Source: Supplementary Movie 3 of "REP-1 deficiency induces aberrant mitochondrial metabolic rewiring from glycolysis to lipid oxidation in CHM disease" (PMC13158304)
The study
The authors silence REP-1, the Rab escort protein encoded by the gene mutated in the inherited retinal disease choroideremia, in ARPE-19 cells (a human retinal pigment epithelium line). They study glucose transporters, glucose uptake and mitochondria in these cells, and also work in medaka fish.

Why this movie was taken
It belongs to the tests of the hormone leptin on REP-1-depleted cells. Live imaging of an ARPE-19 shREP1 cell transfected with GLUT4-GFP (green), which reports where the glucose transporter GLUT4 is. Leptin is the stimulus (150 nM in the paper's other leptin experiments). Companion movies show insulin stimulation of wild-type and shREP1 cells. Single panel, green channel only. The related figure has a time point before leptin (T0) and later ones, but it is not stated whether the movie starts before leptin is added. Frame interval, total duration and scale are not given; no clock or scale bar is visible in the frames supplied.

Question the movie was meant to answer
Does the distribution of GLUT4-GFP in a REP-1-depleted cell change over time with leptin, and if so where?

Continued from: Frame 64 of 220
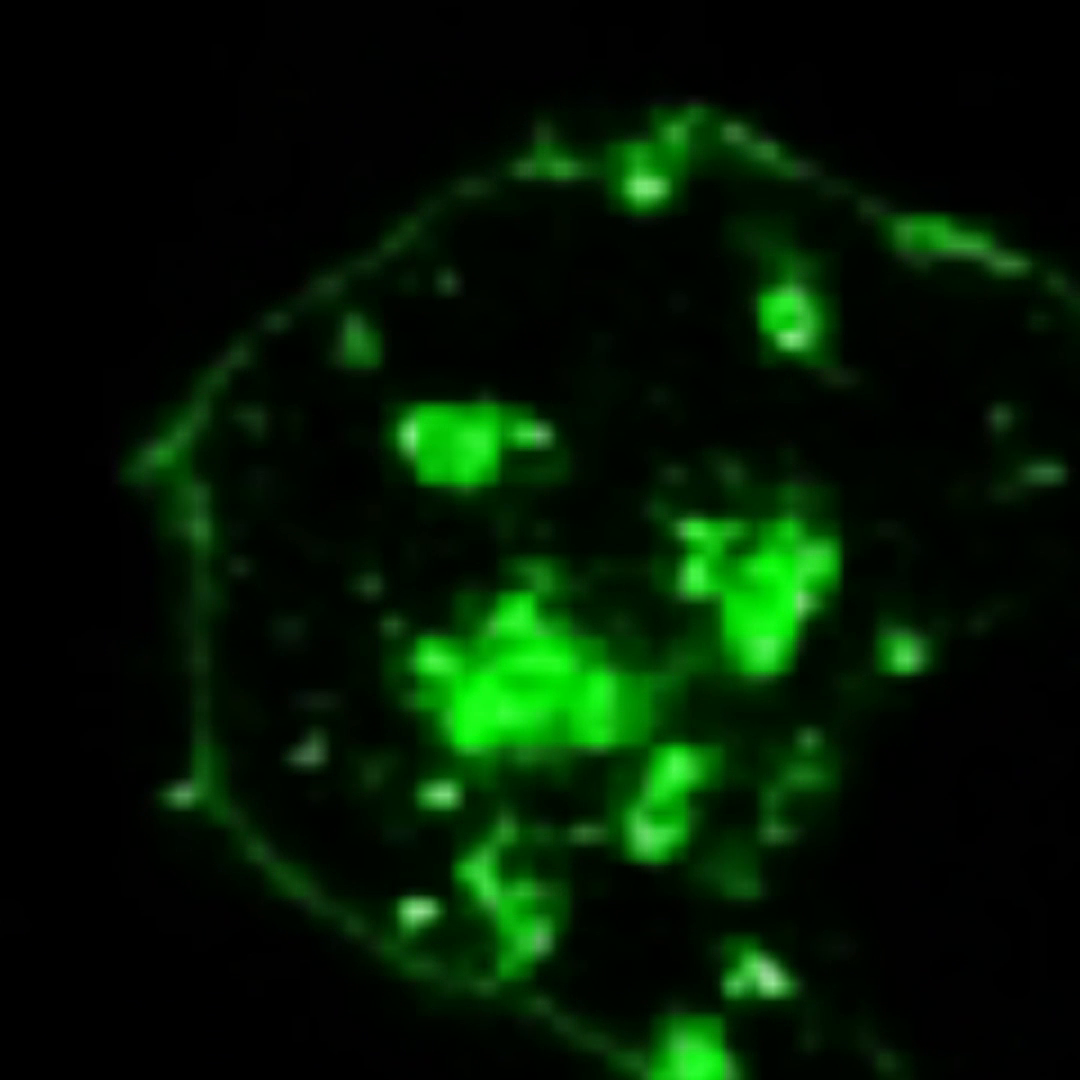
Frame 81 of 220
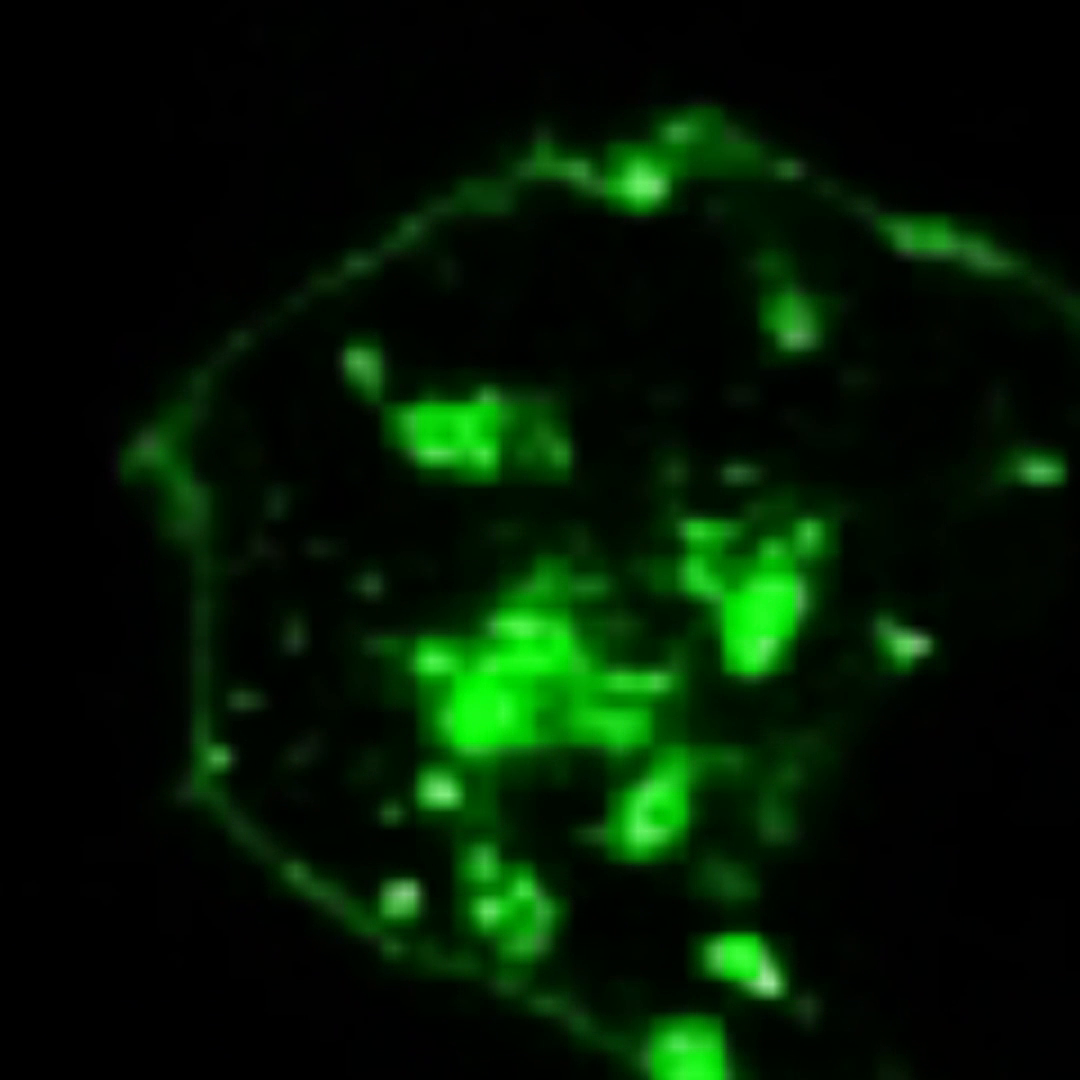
The main GLUT4 cluster is loosening on one flank, while smaller compartments around it consolidate, so transporter is being rearranged within the internal store. The cluster's broad side facing its large neighbour divides into two short, finger-like extensions, seen in two successive changes of the image. Tubules drawn out along microtubules would do this, although elongated vesicles already packed there could simply be separating. The compact endosome above meanwhile links to its companion punctum by a short curved arm, which then becomes diffuse, so that contact looks like a brief tubule.

Beneath the cluster, the waisted body draws its two lobes together and becomes one rounded, tapered compartment with a dim centre. The lobes have now stayed together through several image changes, which favours a single endosome. Its former neighbour fades to a faint haze, so it has emptied, dispersed or left focus. The curved strand nearer the lower edge gathers into a knot of puncta.

The punctum close to the lower membrane is still there, without visible fusion, so it is behaving more like a docked or slowly moving endosome than a carrier delivering GLUT4. The top patch turns hazier again, but the surface outline shows no sustained gain.

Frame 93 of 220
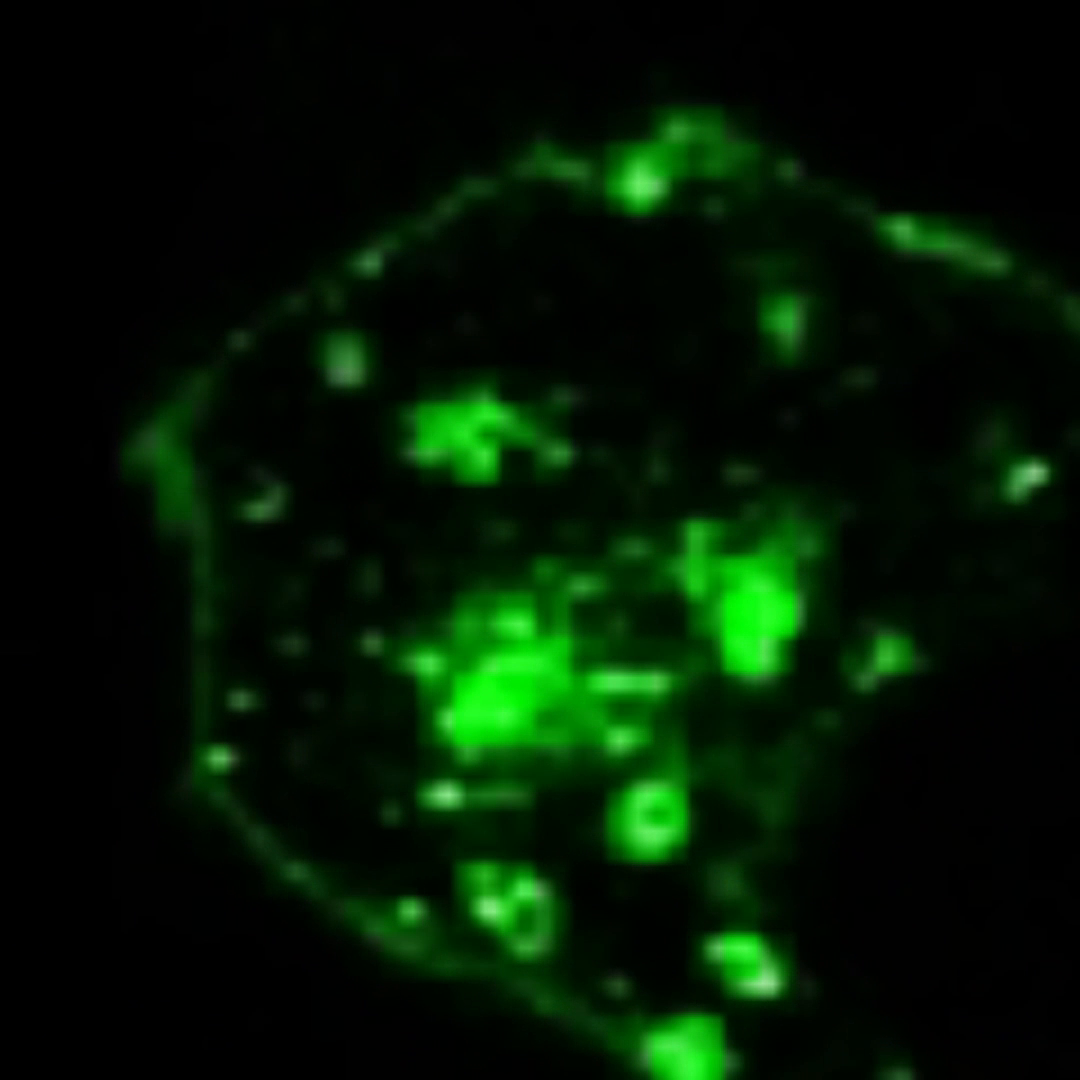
The GLUT4 endosomes are taking on clearer ring shapes while thin extensions form and separate, so membrane is still being sorted within the internal store. The tapered body beneath the main cluster loses its tail and rounds into a ring whose dim centre persists through both image changes. This strengthens the case for one endosome with transporter on its limiting membrane. The knot near the lower edge also forms a ring bearing bright spots.

On the main cluster, one finger thins and then looks nearly detached, while the other shrinks to a punctum, as tubules undergoing fission would. A punctum below gains a thin tail, a tubule or the streak of a vesicle moving during the scan.

The punctum near the lower membrane shrinks and sits closer to it, just as the adjacent outline thickens. This is the best candidate yet for local delivery, but a tilt or focus shift could explain it, and fusion is not seen. The large stores remain, with no cell-wide surface gain.

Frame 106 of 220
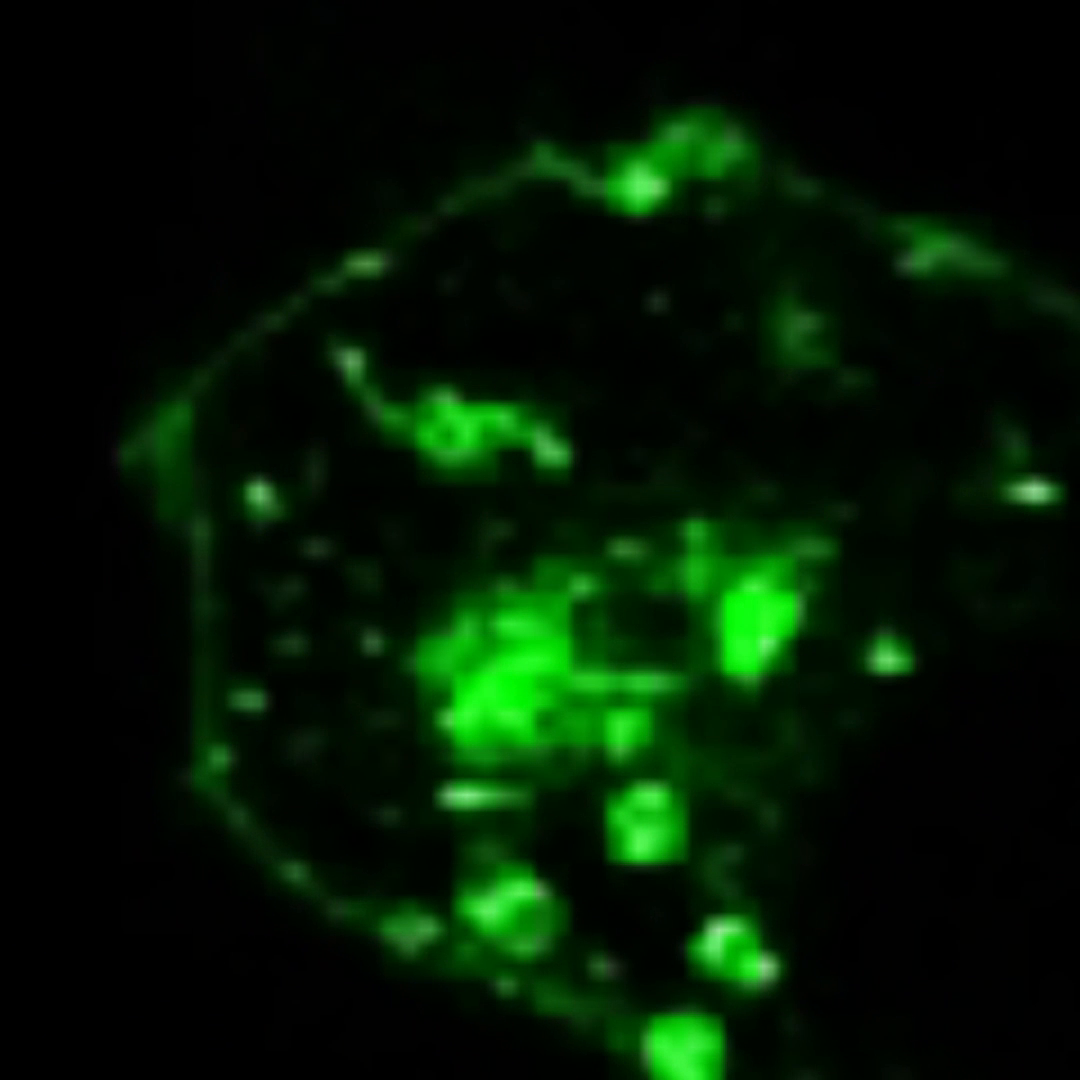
The GLUT4 endosomes are now making long tubular connections, the clearest sign so far of membrane being drawn outward from an internal compartment. The compact body above the main cluster regains a dim centre and, at the last image change, extends a thin, curved tubule toward the nearby cell flank. Its tip lies where a separate punctum had sat and then faded, so a tubule may have captured that vesicle or grown from it; vesicles lining up would look similar. It stops short of the surface.

On the main cluster, the finger I described as nearly detached is continuous with it again, so fission was not completed. The rounded body below loses its clear dim centre, which weakens the hollow-endosome reading.

The punctum near the lower membrane broadens and abuts the outline. Docking or the start of fusion would fit, but its signal has not clearly spread along the membrane, which becomes patchier nearby. There is still no cell-wide surface gain.

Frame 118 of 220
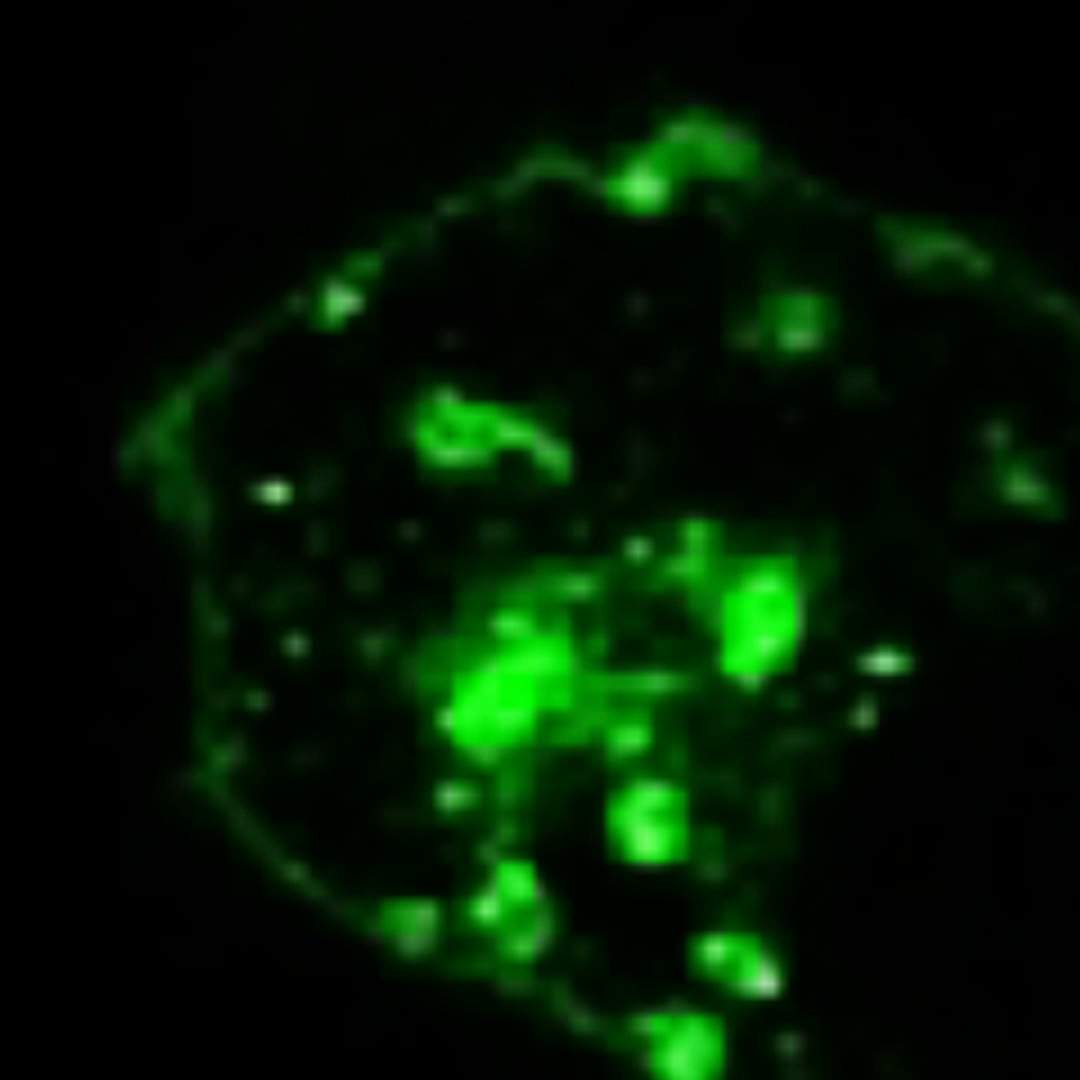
The cell may have sent a GLUT4 carrier from an endosomal tubule to its surface, the most direct hint of outward traffic so far. The tubule reaching from the compact body toward the flank disappears in one image change, and in the same step a bright punctum appears just under the membrane beyond its former tip. A tubule that broke and released its end would do this. Retraction alongside an unrelated vesicle, or an infolding of the membrane patch already there, is also possible. The punctum persists through the next change without clearly spreading along the membrane. That fits docking, but it does not exclude fusion: in unstimulated adipocytes most fusion events leave GLUT4 clustered at the fusion site (PMC10600063).

On its other side, the compact body now joins its companion punctum through a continuous curved tubule. A faint strand also appears between the main cluster, whose hazy flank dims, and the ring-bearing compartment below. The punctum at the lower membrane remains compact, so it shows no dispersal of transporter into the membrane. There is still no cell-wide surface gain.

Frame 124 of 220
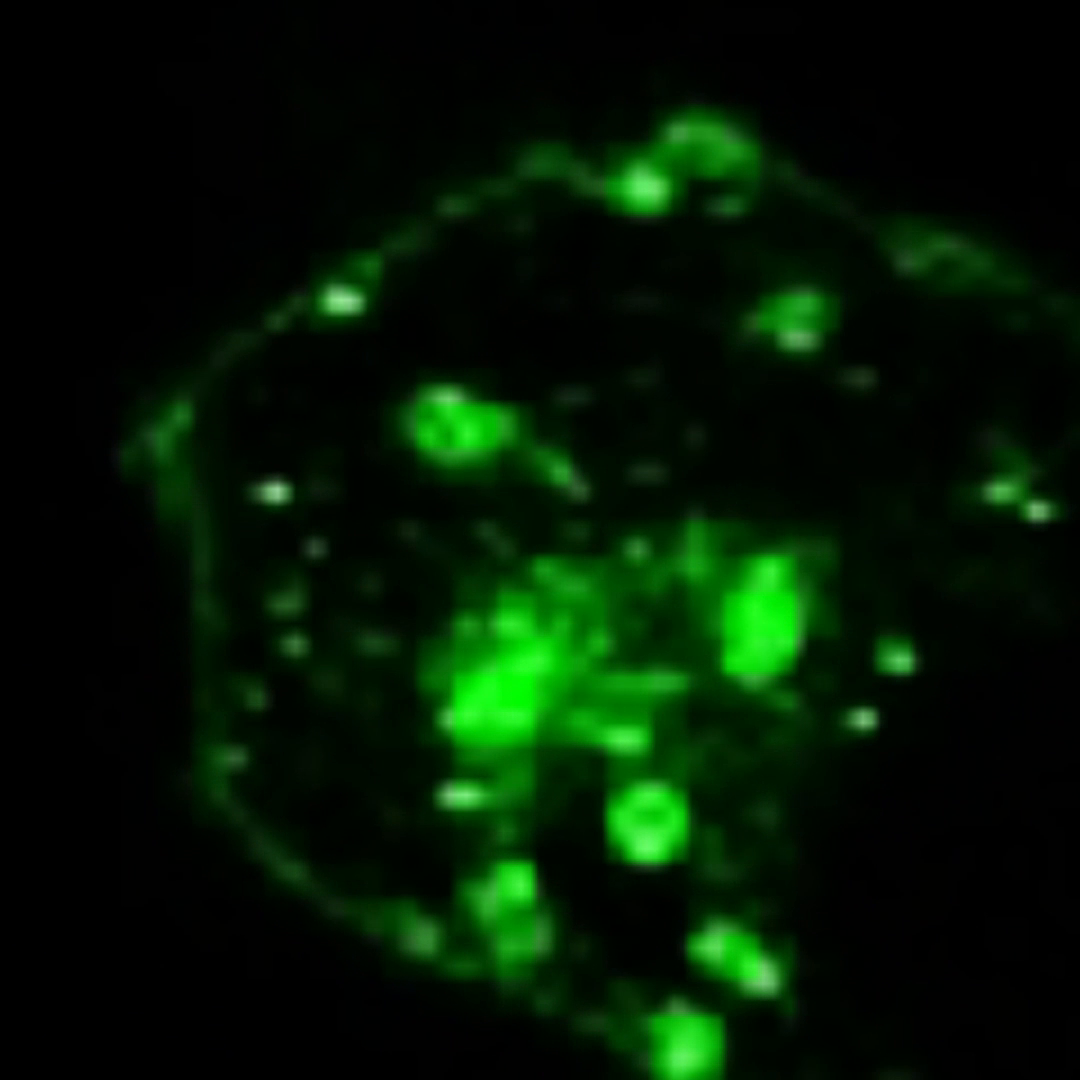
The tubule joining the compact endosome to its companion now appears to be pinching off. In a single image change its base thins to a dim neck, the endosome rounds up with a dim centre, and the far part remains as a slender fragment pointing toward the main cluster. Tubule fission would release transporter this way, but a neck too thin or out of focus to detect could still join them. The fragment points inward, so this favours exchange between stores over export.

The main cluster's hazy upper flank breaks into small puncta, perhaps vesicles dispersing. The rounded body below shows a clear ring again, restoring support for a hollow endosome, while the ring-bearing compartment beside it becomes two lobes. Detail across the cell is no sharper than before, so a cell-wide gain in focus does not explain these changes, though small local shifts in depth could.

The punctum under the upper flank membrane stays compact and bright, consistent with docking or with fusion that keeps the transporter clustered. The one near the lower membrane dims without the outline clearly brightening, so delivery there remains unproven. There is still no cell-wide surface gain.

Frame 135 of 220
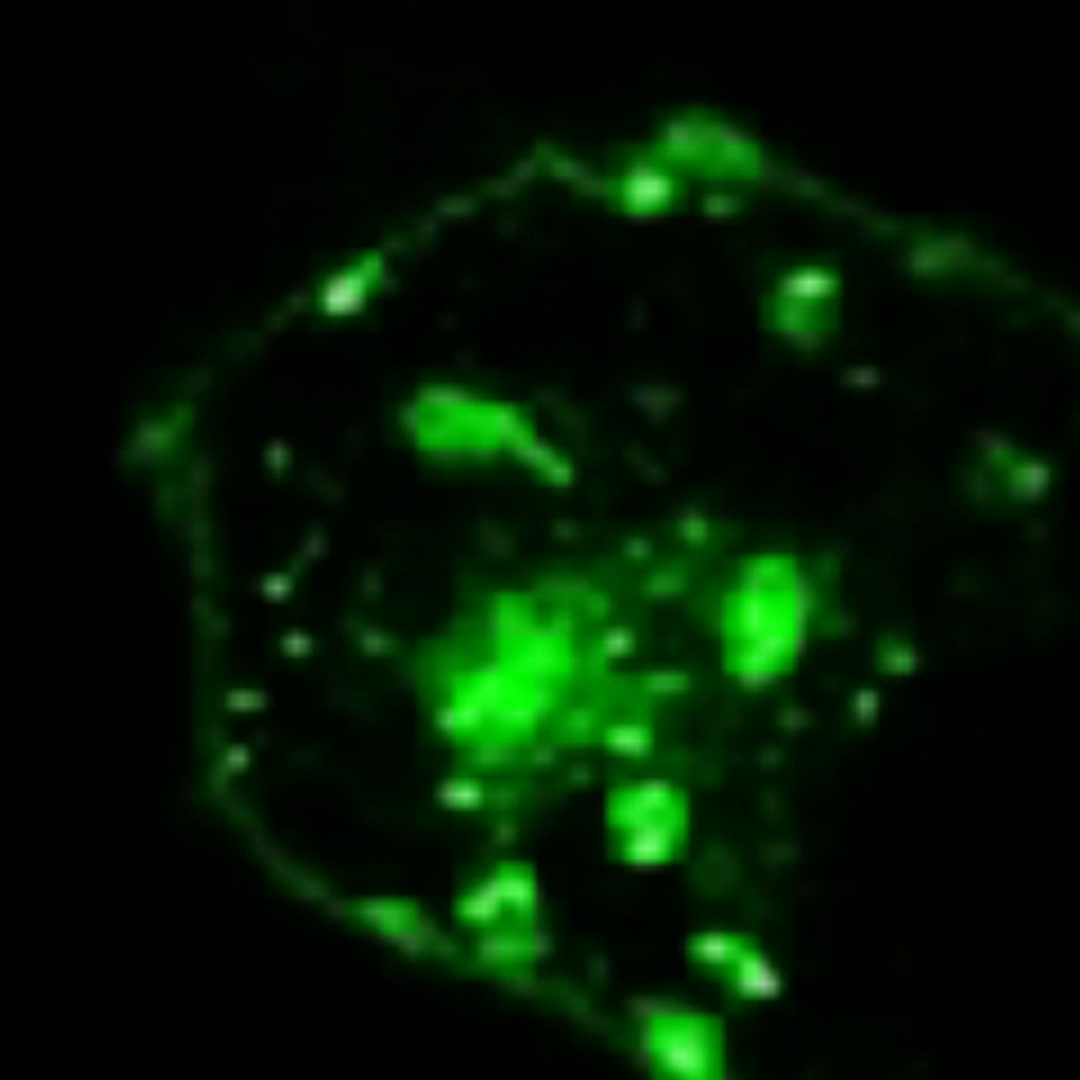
Two GLUT4 structures at the cell edge now spread along the membrane, which supports local delivery better than the earlier compact puncta did. At the lower edge, the compact punctum is replaced by a flattened patch lying along the outline, seen in both image changes. Beneath the upper flank, the punctum I described as docked lengthens along the membrane and joins the small patch beside it. Vesicle fusion followed by lateral spread of transporter would do this, but so would flattening against the membrane, a fold changing shape or a slight tilt.

I suggested the compact endosome's tubule was pinching off; it is now continuous again and tapers from the elongated body, so fission was incomplete or reversed. The main cluster's fingers shorten into puncta, perhaps carriers separating, while the rounded body below loses its clear ring.

The large stores remain, and the gains are confined to these patches, with no cell-wide shift that could be credited to leptin.

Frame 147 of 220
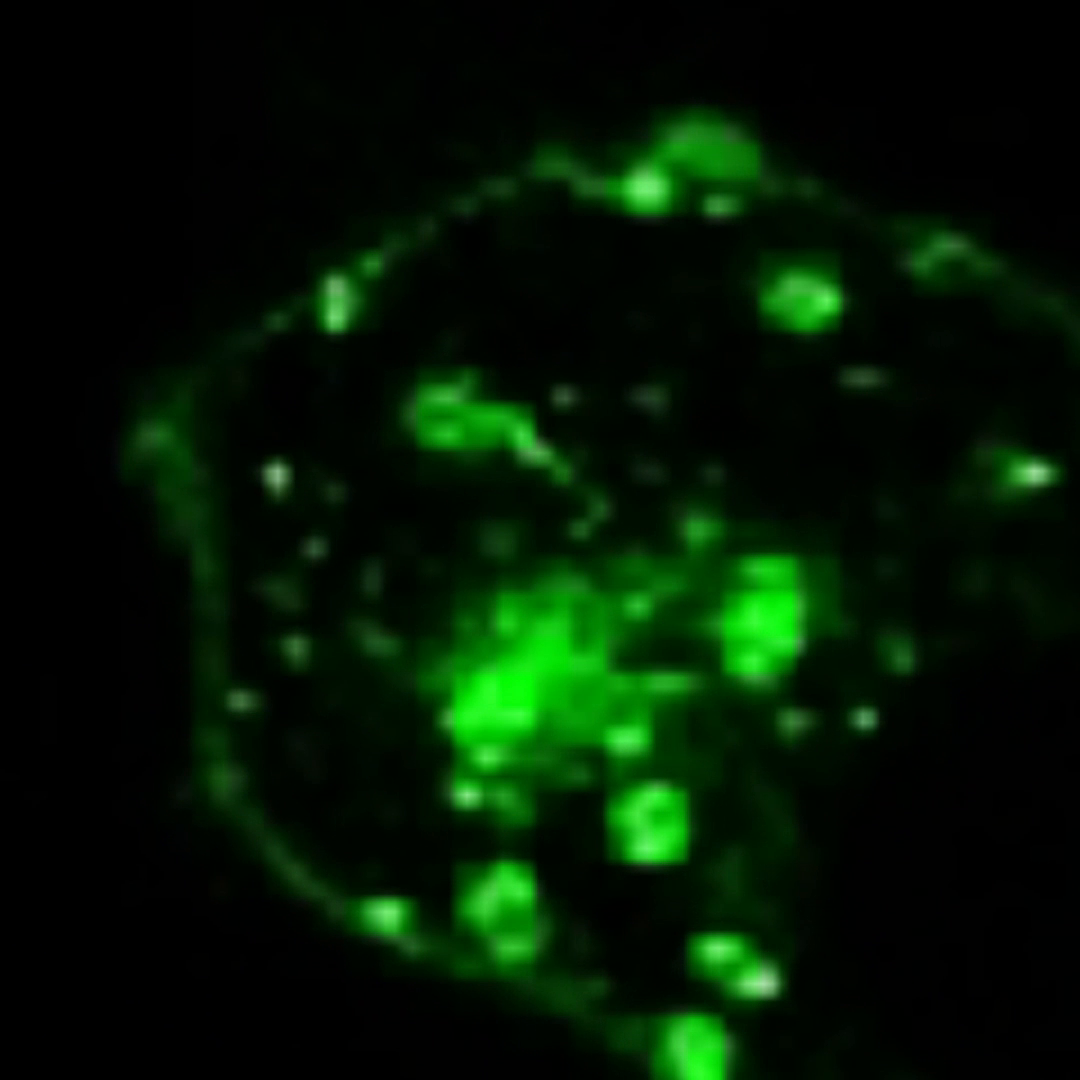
The compact endosome is now drawing its tubule further inward, so this membrane is heading toward the main GLUT4 store rather than the surface. In the single image change of this interval, the tubule grows into a long, thin, beaded thread with a hooked tip that stops just short of the main cluster, while the body behind it loses its solid fill and shows a dim centre. A motor pulling membrane along a microtubule would do this and thin the tubule toward fission, although vesicles lining up beyond its old tip would look similar.

My reading of local delivery at the edge now weakens: the flattened patch at the lower membrane is a compact punctum again, and the upper-flank structure shortens and separates from its neighbouring spot. Transporter that had fused and spread should not regather so readily, so vesicles tethered at the membrane and changing shape or tilt are likelier, though endocytic clustering is possible. The large stores remain, without cell-wide surface gain.

